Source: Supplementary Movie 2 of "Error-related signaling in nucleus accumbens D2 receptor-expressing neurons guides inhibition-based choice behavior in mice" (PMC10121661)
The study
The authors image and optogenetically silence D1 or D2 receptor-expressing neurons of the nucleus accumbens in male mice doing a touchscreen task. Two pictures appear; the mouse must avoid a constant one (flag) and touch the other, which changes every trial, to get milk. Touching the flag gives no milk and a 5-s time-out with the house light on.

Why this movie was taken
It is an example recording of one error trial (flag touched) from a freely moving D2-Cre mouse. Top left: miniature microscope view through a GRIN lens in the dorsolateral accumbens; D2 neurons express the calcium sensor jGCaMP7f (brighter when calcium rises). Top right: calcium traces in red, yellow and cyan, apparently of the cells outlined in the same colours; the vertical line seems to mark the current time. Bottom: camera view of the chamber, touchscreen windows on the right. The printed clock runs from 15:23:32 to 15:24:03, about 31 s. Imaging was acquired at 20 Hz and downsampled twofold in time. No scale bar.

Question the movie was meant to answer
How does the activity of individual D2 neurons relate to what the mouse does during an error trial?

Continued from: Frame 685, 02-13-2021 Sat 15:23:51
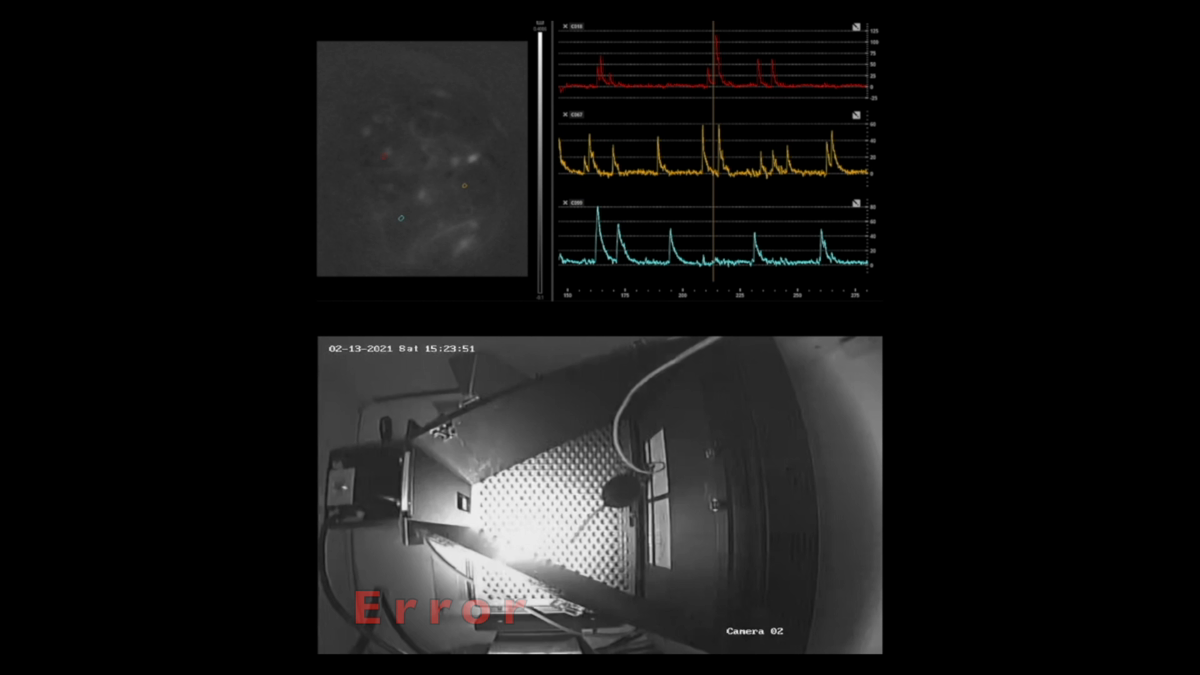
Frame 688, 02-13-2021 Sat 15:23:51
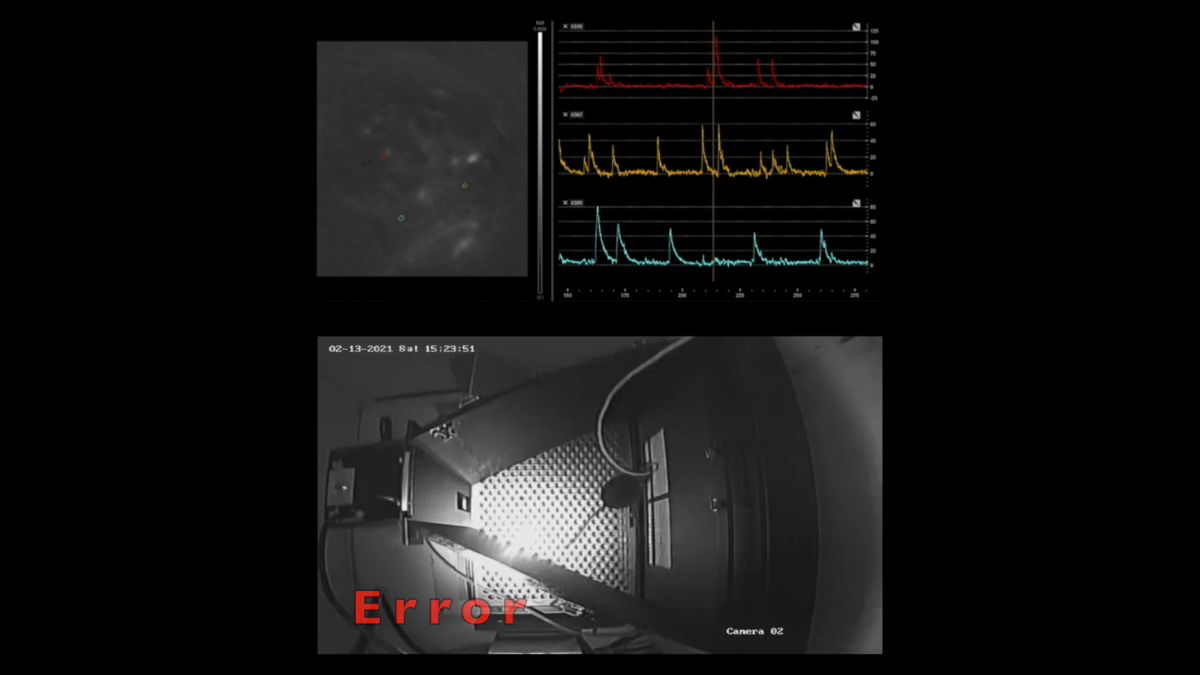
The D2 neurons that were recruited before the touch are still active, and the light has not yet added any new cell. The brighter compact patch near the yellow-outlined neuron and the patch farthest from the red-outlined cell are, if anything, slightly brighter than when the house light came on, while the weaker patches hold or fade a little. Because both began to brighten before the light, it cannot have recruited them. Their continued rise suggests that spiking carried on through the touch, although jGCaMP7f's own rise time could account for part of it. The three traces stay near baseline.

The mouse also holds its place, with its implant still at the second window. Only its cable sways noticeably, so the animal may have made a small head movement, but it has not begun to withdraw. The floor glare keeps shrinking as the camera adapts, while the chamber stays lit by the time-out light. The interval is still only a fraction of a second, so the red-traced cell's imminent rise remains a candidate response to the light, the missing milk or preparation to leave.

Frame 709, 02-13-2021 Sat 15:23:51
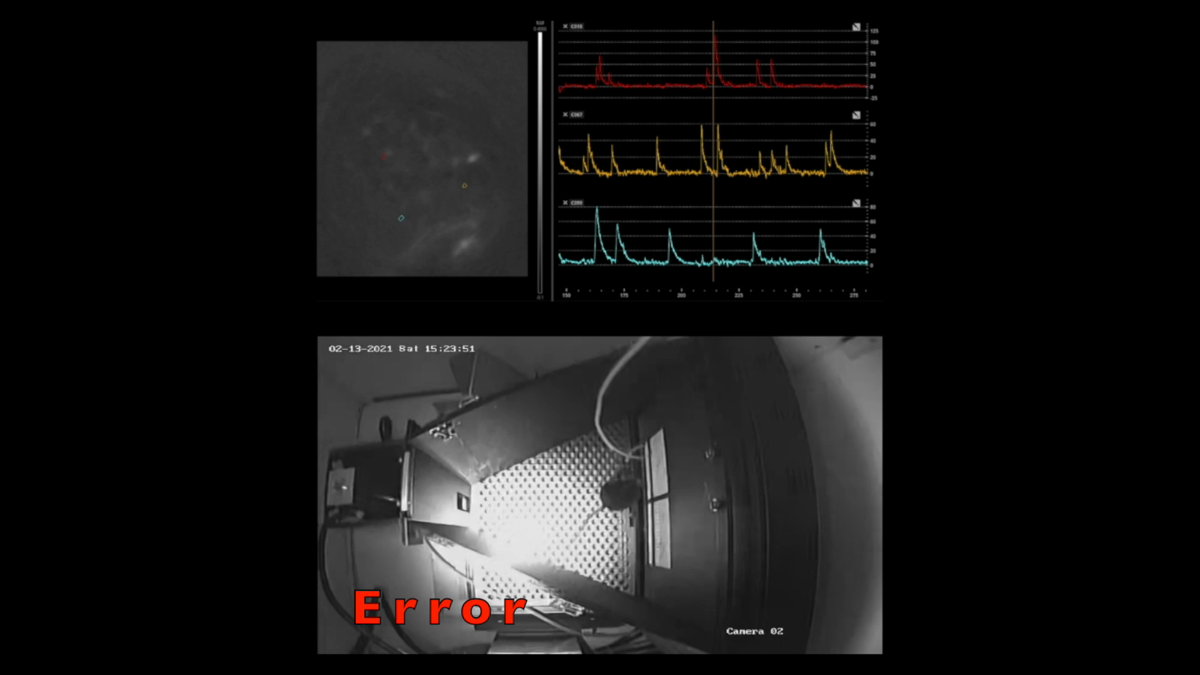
The D2 neurons recruited before the touch now go separate ways, and no new cell has visibly joined. The brighter compact cell near the yellow-outlined neuron peaks at about 15:23:51, some 0.3 s after the house light came on, then loses about a quarter of its signal. Its dimmer partner and a central patch fade almost completely. The patch farthest from the red-outlined cell instead goes on brightening for another quarter of a second and then holds. The falling cells have probably stopped bursting and are clearing calcium, whereas the far cell probably kept firing longer. Firing therefore spans the touch, so these cells could carry commitment to the choice, but they began too early to be answering the error.

The mouse stays still for most of this interval, then its implant and cable begin to pull back from the second window while its body remains in place. This looks like the first head withdrawal or turn. The three traces are still near baseline, so this movement becomes visible before the red-traced cell's large calcium rise, making withdrawal a rival to outcome as its driver.

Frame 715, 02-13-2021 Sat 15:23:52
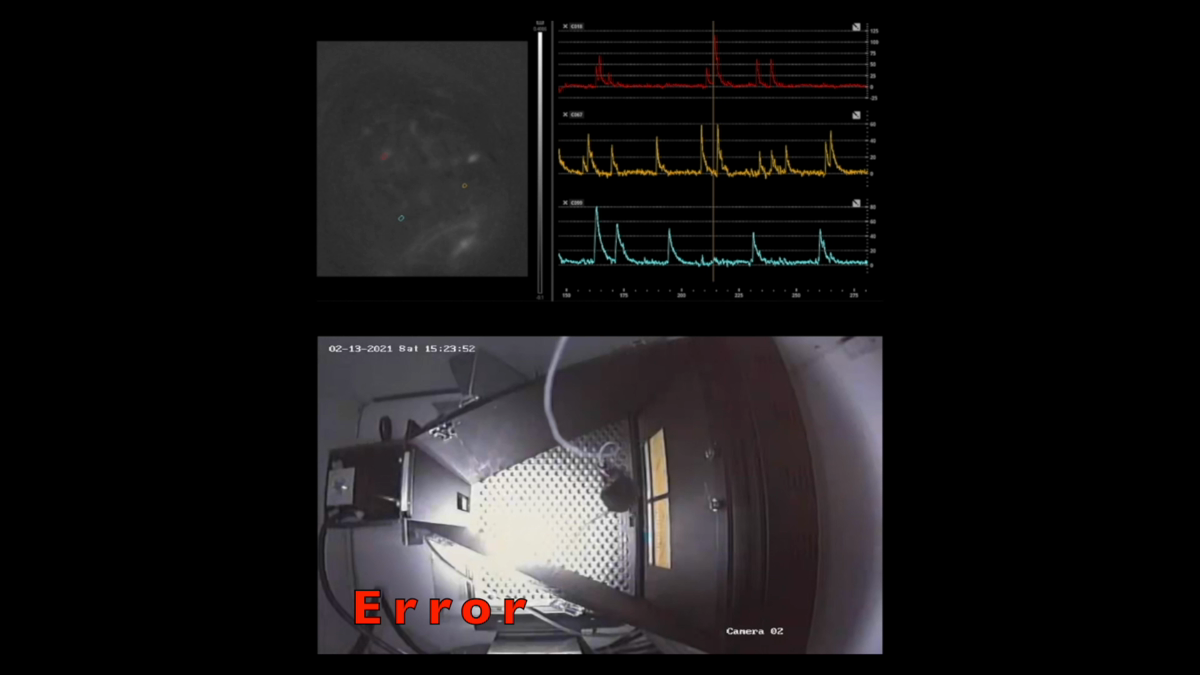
The red-outlined D2 neuron is starting its large calcium rise, about 1.1 s after the error light came on. The patch at its outline brightens, and the time marker stands at the foot of that rise, while the yellow- and cyan-traced cells stay near baseline. The compact neuron near the yellow-outlined cell dims a little further and the farthest patch persists, so the new burst is added to what remains of the choice-related activity.

The mouse draws its head back from the second window and turns it along the screen about 0.2 s before this cell brightens, while its body stays put. Because GCaMP sensors of this family take on the order of 0.1 s to reach half of a single-spike response (PMC10060165), the spikes may have begun with the withdrawal. Excitatory input linked to withdrawal could drive the burst, or slower input about the missing milk; a dopamine dip might make the cell easier to excite. In the correct trial recorded earlier in this session the mouse also turned away from the screen after its touch and this neuron stayed silent, which favours something about the error over withdrawal alone. A prompt response to light onset fits less well.

The camera's switch to colour supports sustained visible house light, so the earlier glare changes were probably exposure adjustments.

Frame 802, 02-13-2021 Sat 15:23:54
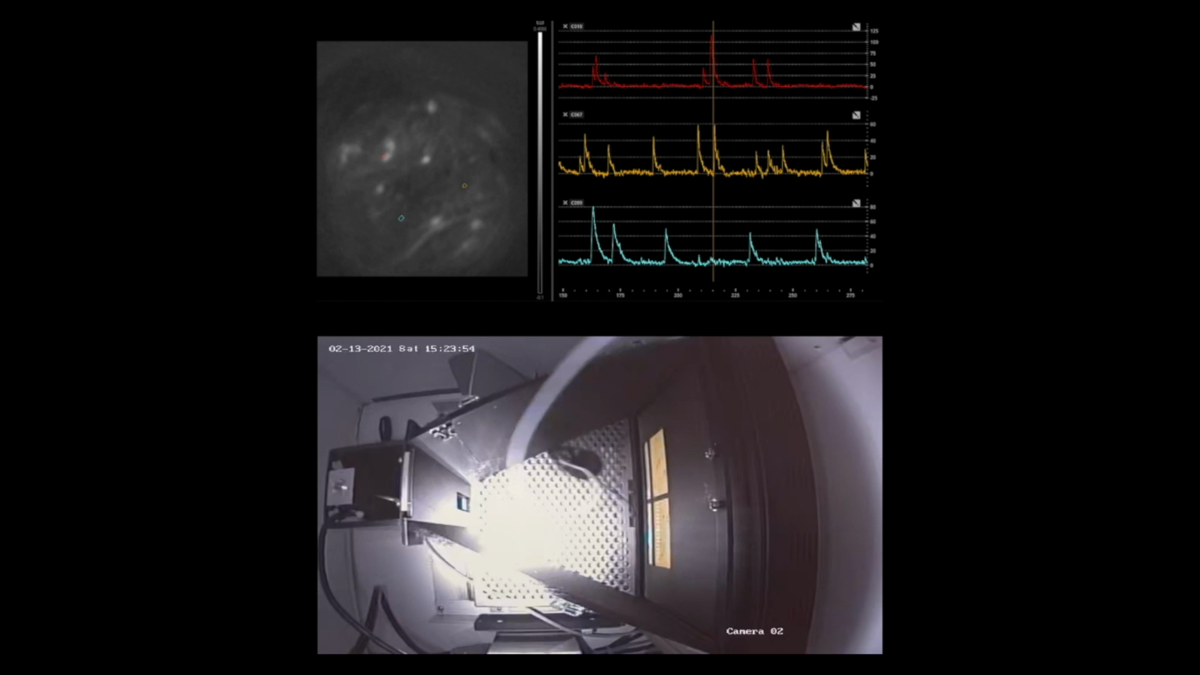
The red-outlined D2 neuron fires its large burst as part of a broad recruitment. It brightens with its neighbours within 15:23:52, while the mouse's body is still by the screen, peaks near 15:23:53 and has begun to fall by the end of the interval, with the time marker now just past its peak. Cells beyond the yellow-outlined neuron and at the far side of the field light up within the same half second, so the burst is widespread rather than confined to one cluster. The compact neuron near the yellow outline fades slowly.

The body leaves the screen late in 15:23:53, and as the mouse turns along the side wall toward the rear, its tail pointing back at the screen, a second set of cells lights up at about 15:23:54.2 beside the red-outlined cell and beyond it. The red-outlined neuron thus leads the body movement by about a second, whereas this second set accompanies the turn.

The red-outlined neuron also rose before the approach run, so excitatory input for starting a movement could contribute to both bursts. However, it stayed silent through the run, touch and return of the correct trial recorded earlier in this session. Its much larger rise here may therefore reflect added outcome input, perhaps with dopamine's restraint lifted, although house light and a different turn also set this moment apart. The cyan trace stays flat, and the yellow-traced cell's rise is imminent.

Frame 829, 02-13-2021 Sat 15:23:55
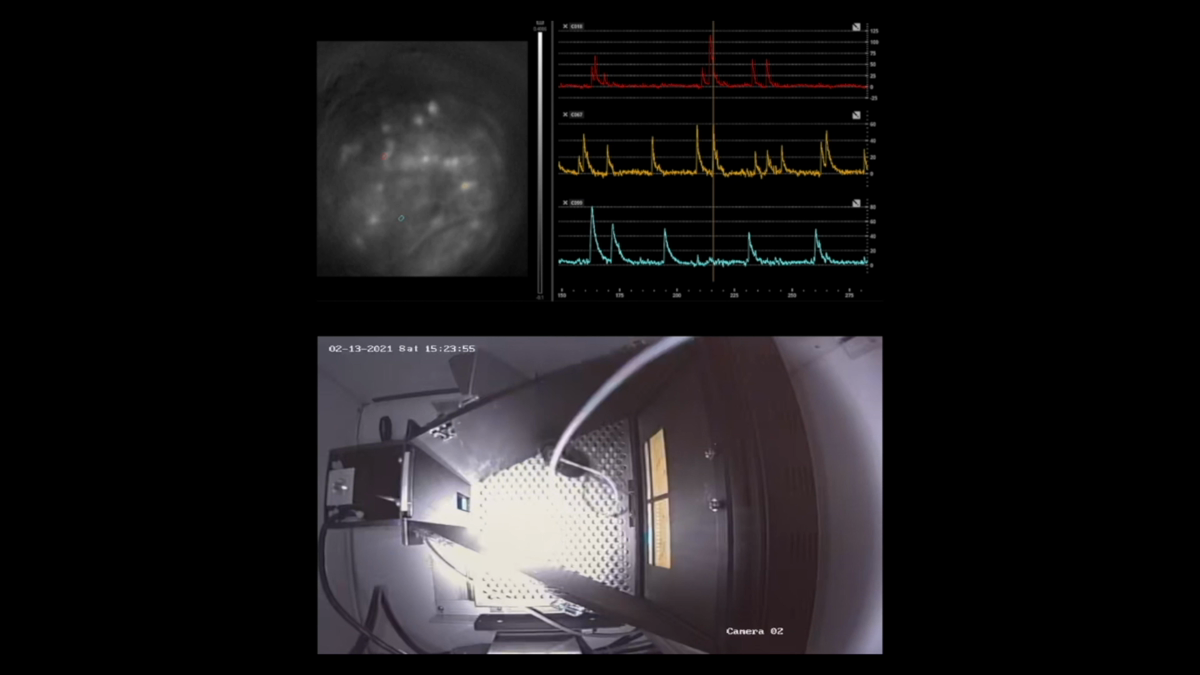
The D2 population launches a second broad wave, and this time the yellow-outlined neuron joins. The field changes little at first. Then, within about the last 0.4 s of this interval, this cell brightens with a row of patches across the centre and others farther out, as the time marker reaches its tall peak. The red-outlined neuron's group dims while its trace falls from its peak, consistent with calcium clearance after its burst; the cyan trace stays flat. Established patches keep their positions, so image shift cannot explain the wave, though out-of-focus neurites may add to the glow.

The mouse stays near the side wall facing away from the screen, while its cable swings back and forth before the wave begins. This suggests head movement, but not every swing recruits these cells. The yellow-outlined neuron and some central neighbours were also active together before the choice, and this cell burst early in the correct trial too. Its burst here, about four and a half seconds after the error light, is therefore unlikely to be error-specific. Shared excitatory input about reorienting or starting the next action is more likely, although delayed outcome input could contribute.

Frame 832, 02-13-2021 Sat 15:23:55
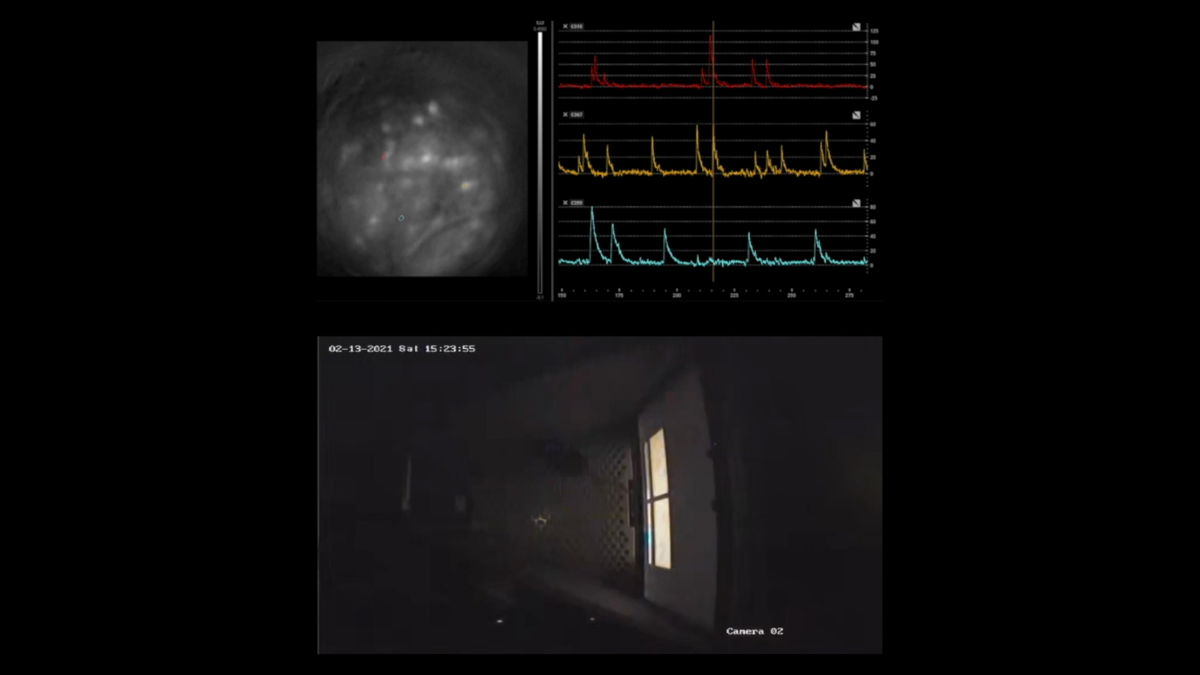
The time-out has just ended: the house light goes out 5.0 s after it came on, while the D2 neurons are still in their second broad wave. The yellow-outlined neuron and the row of central cells remain bright, one central patch becomes slightly brighter, and the established patches keep their places. The yellow trace is at its tall peak, the red is still falling, and the cyan stays flat.

Because this wave began about half a second before darkness fell, light offset cannot have started it. Excitatory input linked to reorienting remains likely, and the timing adds anticipation of the time-out's end as a speculative alternative. Any response to darkness itself would need a little longer to appear in jGCaMP7f.

The mouse is just visible near the side wall and has not clearly moved, although small head movements would be hidden in the dark view.

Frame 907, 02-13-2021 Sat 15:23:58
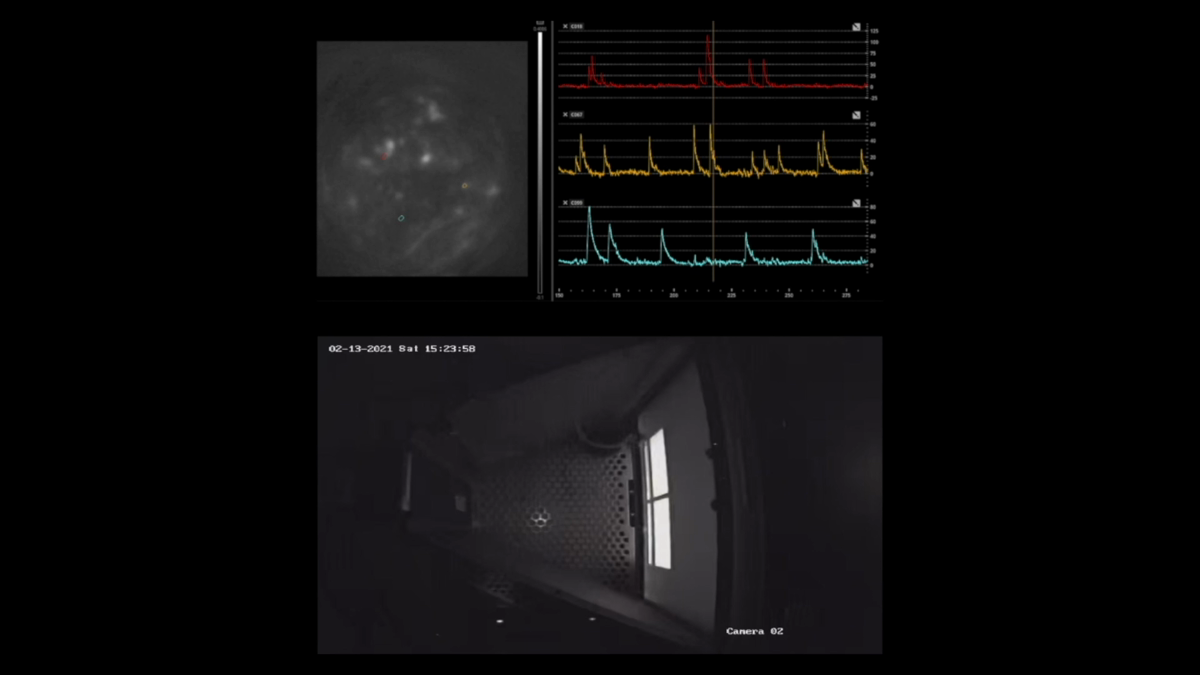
The D2 population leaves its broad wave and passes activity to a few cells as darkness falls and the mouse then moves. The diffuse glow and most of the row of central cells fade first, and the yellow-outlined neuron loses about half its signal by 15:23:57 as its trace falls, consistent with calcium clearance after a burst. One central neuron instead keeps brightening until nearly 15:23:57, so it must have gone on firing after the wave peaked.

Two neurons beyond the yellow-outlined cell and one near the red-outlined cell brighten around 15:23:56, roughly half a second after the light went out and before the mouse visibly moves, making light offset one possible input. Two cells beside the red-outlined neuron follow, one at 15:23:56-57 and one just after 15:23:57, while the red trace decays toward baseline. The latter had already brightened during the earlier turn, so it fires again without the red-outlined neuron and the two are not locked together.

Meanwhile the mouse shifts onto the floor and then appears to move to the screen-side corner, although its dim outline hides its head. Excitatory input about this movement probably recruits the later cells, but the end of the time-out is an overlapping explanation. The cyan trace stays flat.

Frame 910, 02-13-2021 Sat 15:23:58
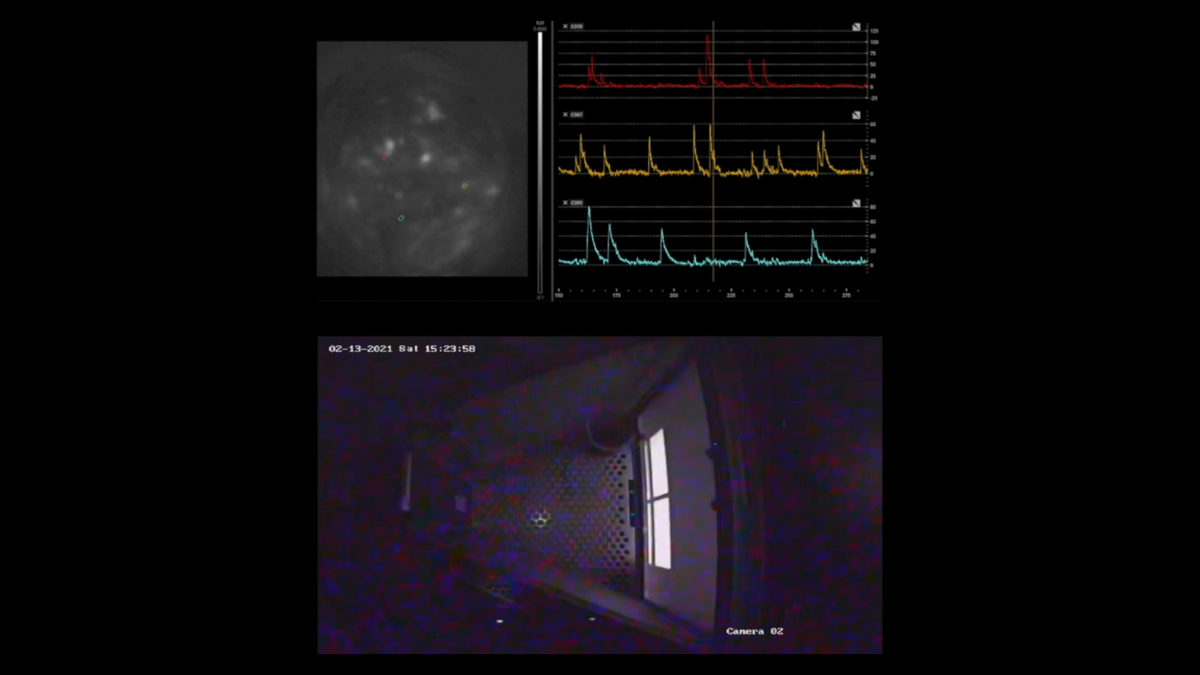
The D2 neurons hold the pattern they had at the end of the last interval: the cells beside the red-outlined neuron, one central cell and a farther group stay lit, and no new cell clearly joins. The red and yellow traces are still finishing their decay and the cyan trace is flat. Over such a short interval, this steady signal could be continued firing or simply calcium that has not yet been cleared, so it does not by itself show ongoing input.

The mouse also appears to stay in the screen-side corner, although small head movements would be lost in the dark. The coloured speckle is a camera change, not a new light the animal could respond to.

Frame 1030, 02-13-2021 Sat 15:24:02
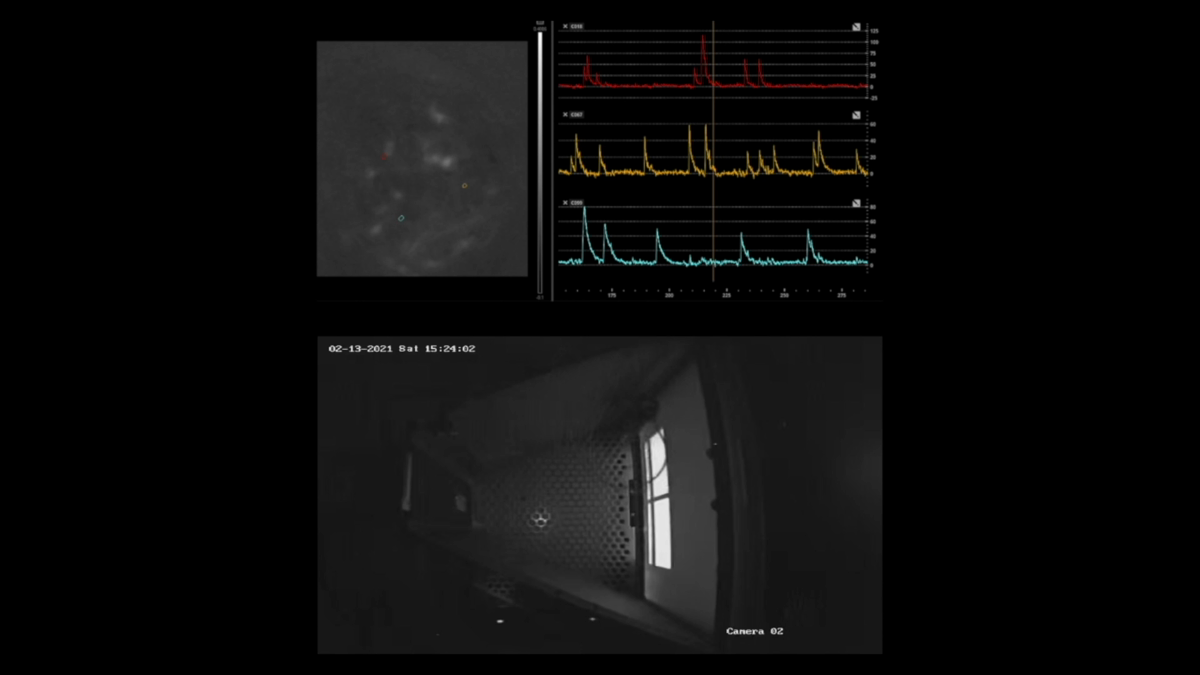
The D2 population is settling but does not fall silent: activity passes from the cells beside the red-outlined neuron, which fade over these four seconds, to a different set. Right at the start a brief glow spreads between the central cell and the yellow-outlined neuron, and the group farthest out in that direction strengthens and stays the brightest patch for the next two seconds. A cell near the cyan-outlined neuron then lights up at about 15:23:59.5, another nearby at 15:24:00, and a neighbour of the central cell by 15:24:01. The cyan trace itself stays flat, and the red and yellow traces have returned to baseline, so the brief glow near the yellow-outlined cell is probably neurites or other cells.

New patches rising while others fall cannot be leftover calcium alone, so some neurons are still receiving burst-driving input. The central cell, by contrast, fades steadily to about a quarter of its starting brightness, which clearance after its earlier burst can explain.

Meanwhile the mouse remains in the screen-side corner. It seems to reach briefly toward the nearest window edge at 15:23:59, as the farthest group strengthens, then its cable loops across that window from about 15:24:01, suggesting head turning or exploration rather than a return to the rear. Input about head movement or the screen could recruit this subset. With the error light long gone, prolonged outcome signalling is possible but less direct, and the dim view prevents closer matching.

